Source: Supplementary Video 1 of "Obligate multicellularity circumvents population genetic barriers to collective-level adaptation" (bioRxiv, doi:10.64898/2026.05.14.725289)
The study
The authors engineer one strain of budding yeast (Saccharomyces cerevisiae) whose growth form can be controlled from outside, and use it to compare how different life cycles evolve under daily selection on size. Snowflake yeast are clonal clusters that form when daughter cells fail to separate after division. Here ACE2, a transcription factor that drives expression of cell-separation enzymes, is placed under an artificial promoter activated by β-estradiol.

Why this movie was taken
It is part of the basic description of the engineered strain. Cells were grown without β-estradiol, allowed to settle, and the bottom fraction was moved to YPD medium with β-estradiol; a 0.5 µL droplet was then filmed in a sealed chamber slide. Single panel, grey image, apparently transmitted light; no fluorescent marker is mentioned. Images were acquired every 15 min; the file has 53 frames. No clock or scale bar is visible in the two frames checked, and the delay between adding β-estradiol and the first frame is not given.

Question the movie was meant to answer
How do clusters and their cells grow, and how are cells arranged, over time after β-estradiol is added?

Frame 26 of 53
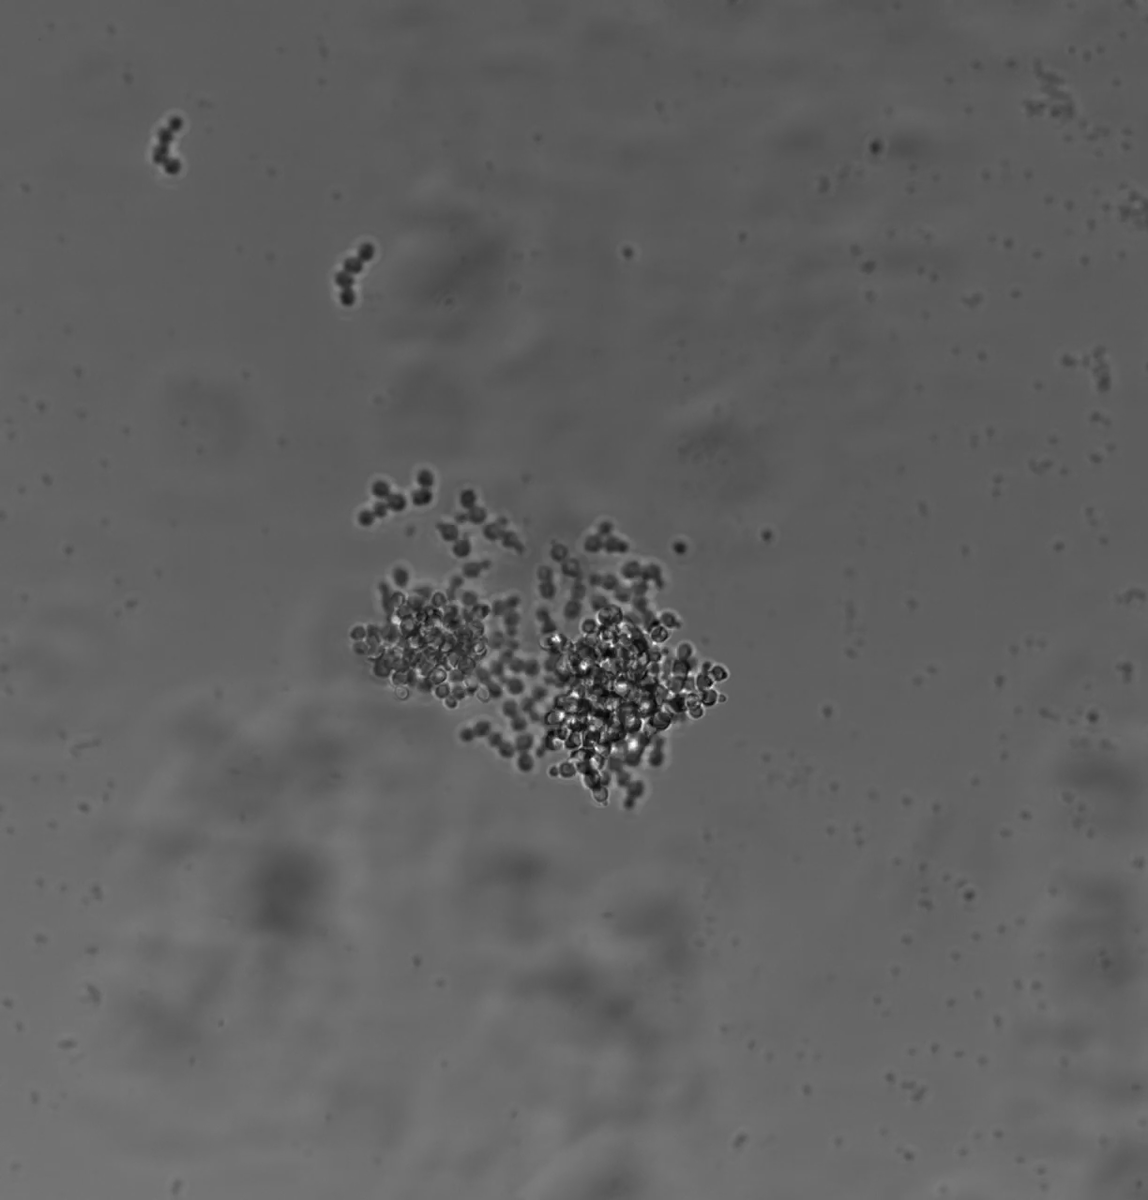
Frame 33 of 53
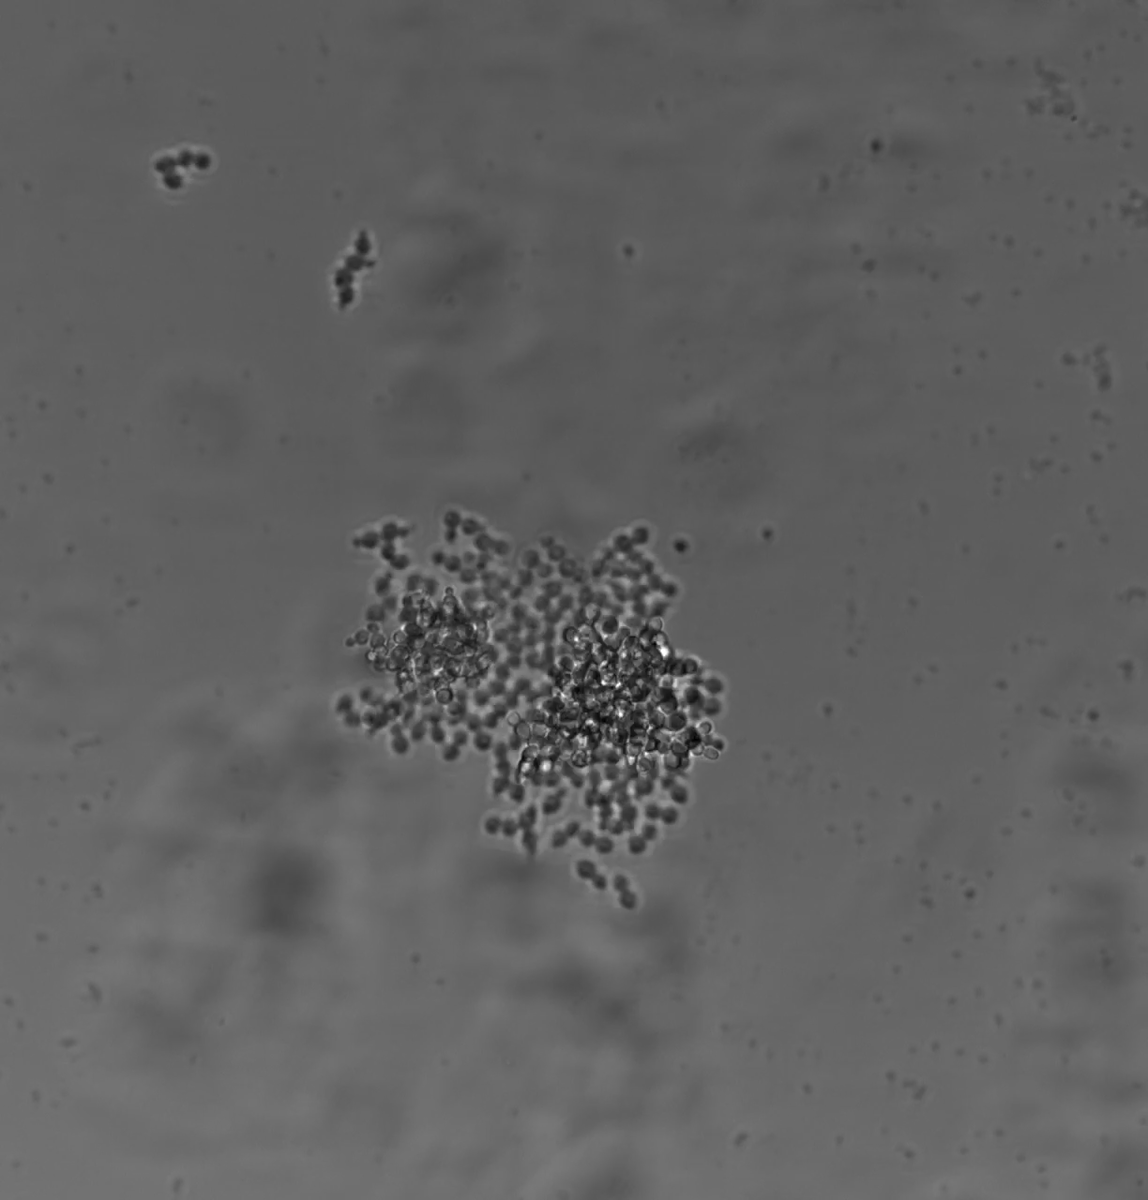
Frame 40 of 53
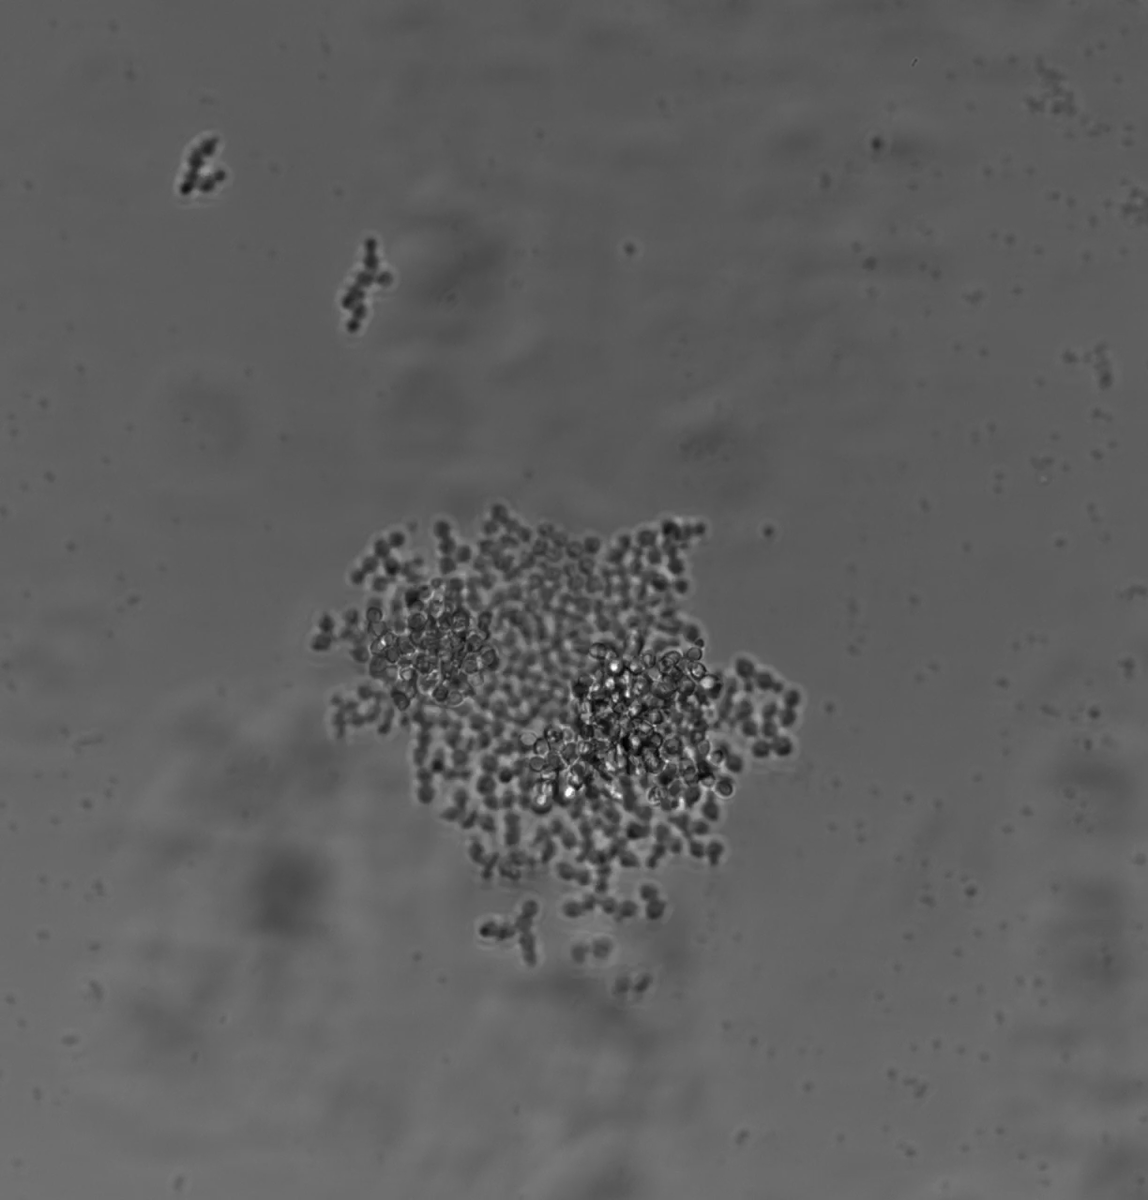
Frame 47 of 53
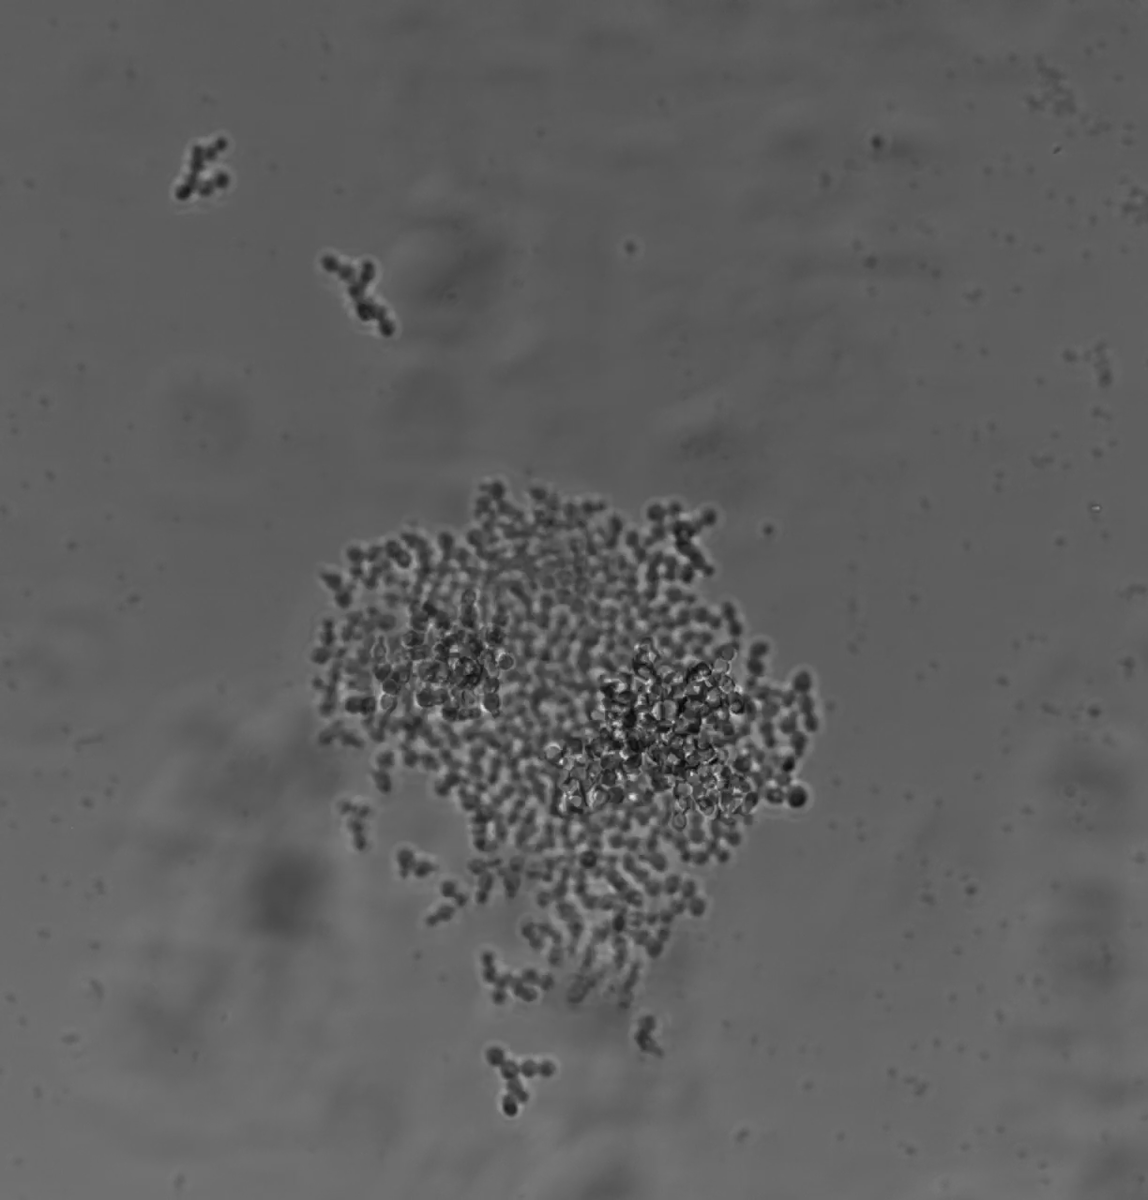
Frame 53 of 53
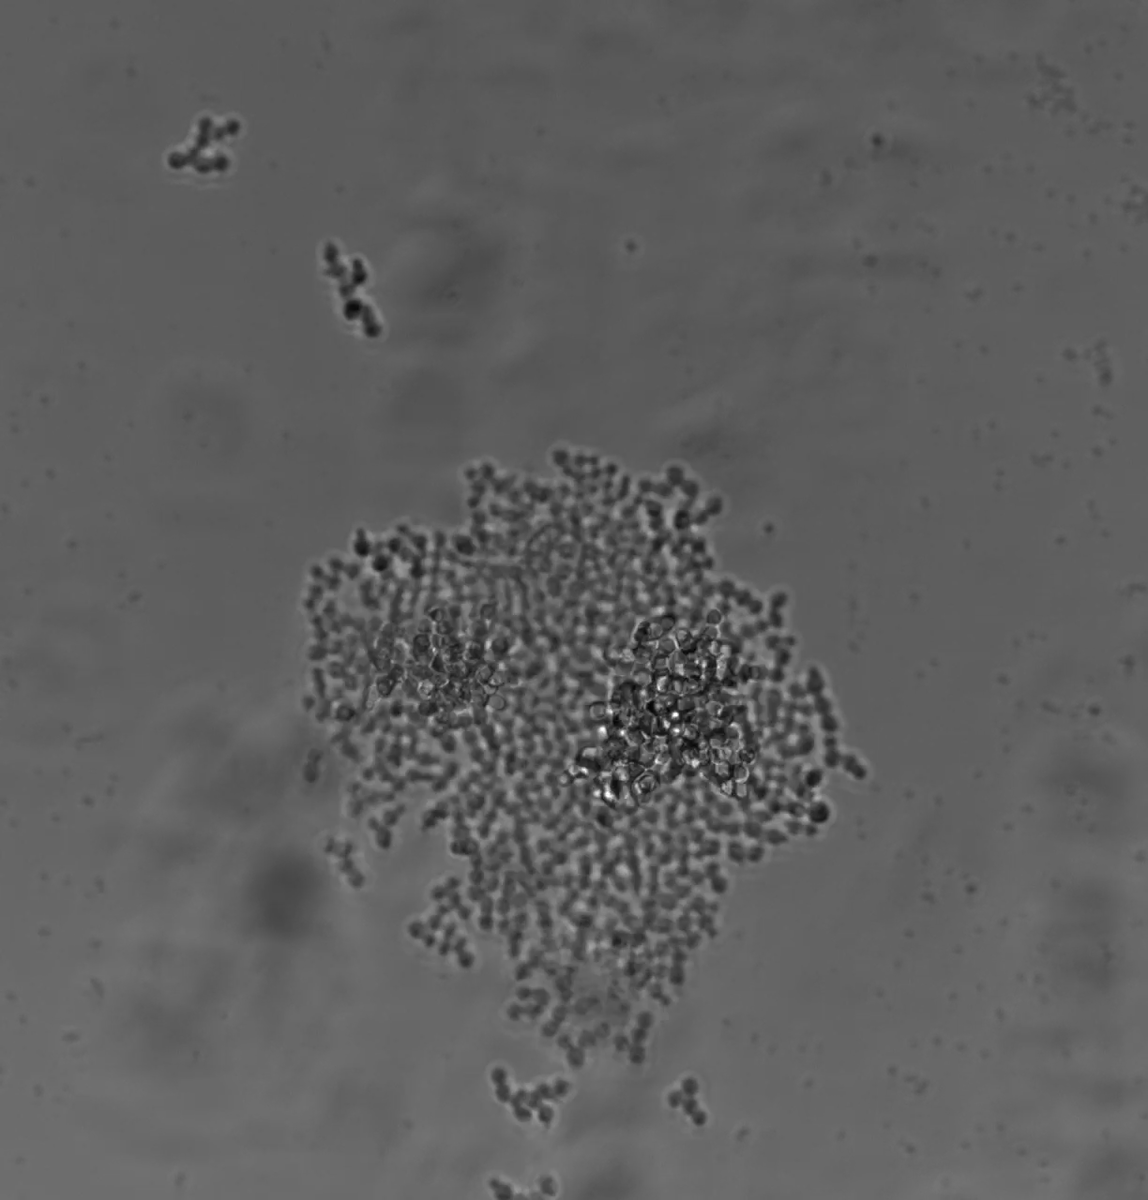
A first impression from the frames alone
Cores hold a roughly constant footprint while the layer expands several-fold, as if they were steady sources. Frames: from frame 26 the loose layer goes from a thin scatter to a sheet of hundreds of cells, while each core keeps about the same footprint and the isolated families only about double. Inference: layer budding at the isolated-family rate seems too slow to account for this gain, so either the cores keep dividing and export the surplus, or layer cells divide faster than isolated ones. A core that sheds as fast as it grows would act as a persistent propagule-producing body rather than an inert remnant, which matters for a life cycle with a multicellular and a dispersing phase. Core height is not visible, so cores could also be thinning or thickening.

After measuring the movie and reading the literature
Old yeast clumps probably keep releasing loose cells
In one movie, after the cell-separation gene is switched on, two old yeast clumps keep about the same outline for nearly seven hours while visible loose cells rise about seven-fold, more than division of those loose cells seems to explain, so the clumps probably add cells, although no single cell was followed out of a clump.

First, what could not be tested: no cell was followed from birth on a core to its release, core height and cell number are invisible, and there is one movie of one starting cluster. The claim that cores act as sources therefore rests on a cell budget, not on tracking.

Snowflake yeast clumps persist because daughters stay joined to mothers. Here the separation regulator ACE2 is switched on in clumps that already exist, and the question is whether the cores left behind are inert or still feed the loose layer.

The observation holds. From frame 26 to 53 (6.75 h) both cores (2 of 2) change little in outline: x1.13 together, x0.94-1.42 over fifteen settings. Visible loose cells rise from about 66 to 461, while two of two isolated families go from 4 to about 8 cells. Two limits: the cores did grow before frame 26, and the whole footprint, cores included, grows only x3.0.

Loose cells do not look faster than isolated ones, though the direct evidence is one freed doublet that doubled between frames 33 and 53, plus late layer expansion at 0.037 per frame against about 0.035 for one doubling per 19-20 frames. Even if one full level of loose cells lay hidden under the cores at frame 26, 137-234 cells remain unexplained. Equal division everywhere needs about 190-230 core cells adding 7-8 per frame, plausible for clumps two or three cells deep (inference).

Several measurements go against a simple steady source. On the right flank loose cells go from 0 to 14 in frames 32-38, but the core edge retreats at the same time, so some may be core cells sinking or rolling out. Sectors that more than double within one window fall from 4 to 1 of 12. A pure exponential fits the counts equally well. Right-core contrast falls slightly.

The simplest mechanism is expected: Ace2 targets digest the septum after division; that older septa resist late induction is inference. An old arm stays attached from frame 16 to about 31 and still buds.

The paper already holds the main idea: Methods say clusters shed unicells, Figure 1a draws it, and Supplementary Figure 1's legend says many groups stay intact. What is left as new is a time course from one cluster. "Persistent propagule-producing body" goes beyond 1.4 cell cycles of evidence. A nuclear marker in 3D, or photoconverted core cells, would settle it.

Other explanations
(1) Hidden under-layer already loose at frame 26 spreads out. For: cells come from beneath core edges; whole footprint grows 0.040-0.045 per frame, only a little above one doubling per 19-20 frames, and 0.040 late; outflow at core edges would also follow from it. Against: with full underlay in one level, 137-234 cells remain unexplained at x2.55 or x2.0, but two hidden levels were not excluded. Main cause 0.2; contributor about 0.6. (2) Layer cells divide faster than isolated ones. For: pure exponential fits the count about as well as or slightly better than the source model at 0.0347 (rmse 10.1 against 11.3, doubling 9.8 frames), though worse for area (9.3 against 6.3). Against: one freed doublet and late layer expansion match the slow rate. 0.1. (3) Cores drain or thin: old cells leave or sink, without division. For: right-flank retreat during the burst; right-core contrast 35 to 32-33 and fine texture 12 to 10. Against: left-core contrast flat; buds on core cells by eye. As main source 0.2; contributor likely. (4) Segmentation artefact: 0.03; stable over settings and visible by eye. The probabilities overlap because these can act together.

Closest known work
Nearest: the source preprint (opened), same strain, already states shedding and leftover groups. Left as new: only the time course from this one movie (outline near constant, loose-cell count, budget). PMC4309424 (passages opened): restoring ACE2 turns snowflake yeast unicellular, and clusters grow by daughters staying on mothers; differs in being complementation, not induction in formed clusters. PMC6181423 (passages opened): Ace2 targets degrade the primary septum, and low Ace2 leaves cells joined by undegraded septa; does not test old septa after late induction. PMC6106089 (abstract opening only): Candida albicans biofilm as a nidus for continuous release of cells; different organism and structure.

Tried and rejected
Right-flank burst as direct proof of release: withdrawn, because the core edge retreats at the same time. Sector test for a steady source: 60-degree sectors more than doubling in one 6-7-frame window number 4, 3, 1, 1 of 12 in successive windows, so clear local influx is mostly early and uneven; lateral movement also confounds it. Core contrast as thickness: uncalibrated. Outflow of 2.4 px per frame near core edges: also expected from a dividing under-layer. Fit quality: does not separate source from faster division. Coarse texture filter at the lowest threshold took layer cells into the core (x1.42). Searches for inducible ACE2 dispersal found no direct precedent beyond the source.

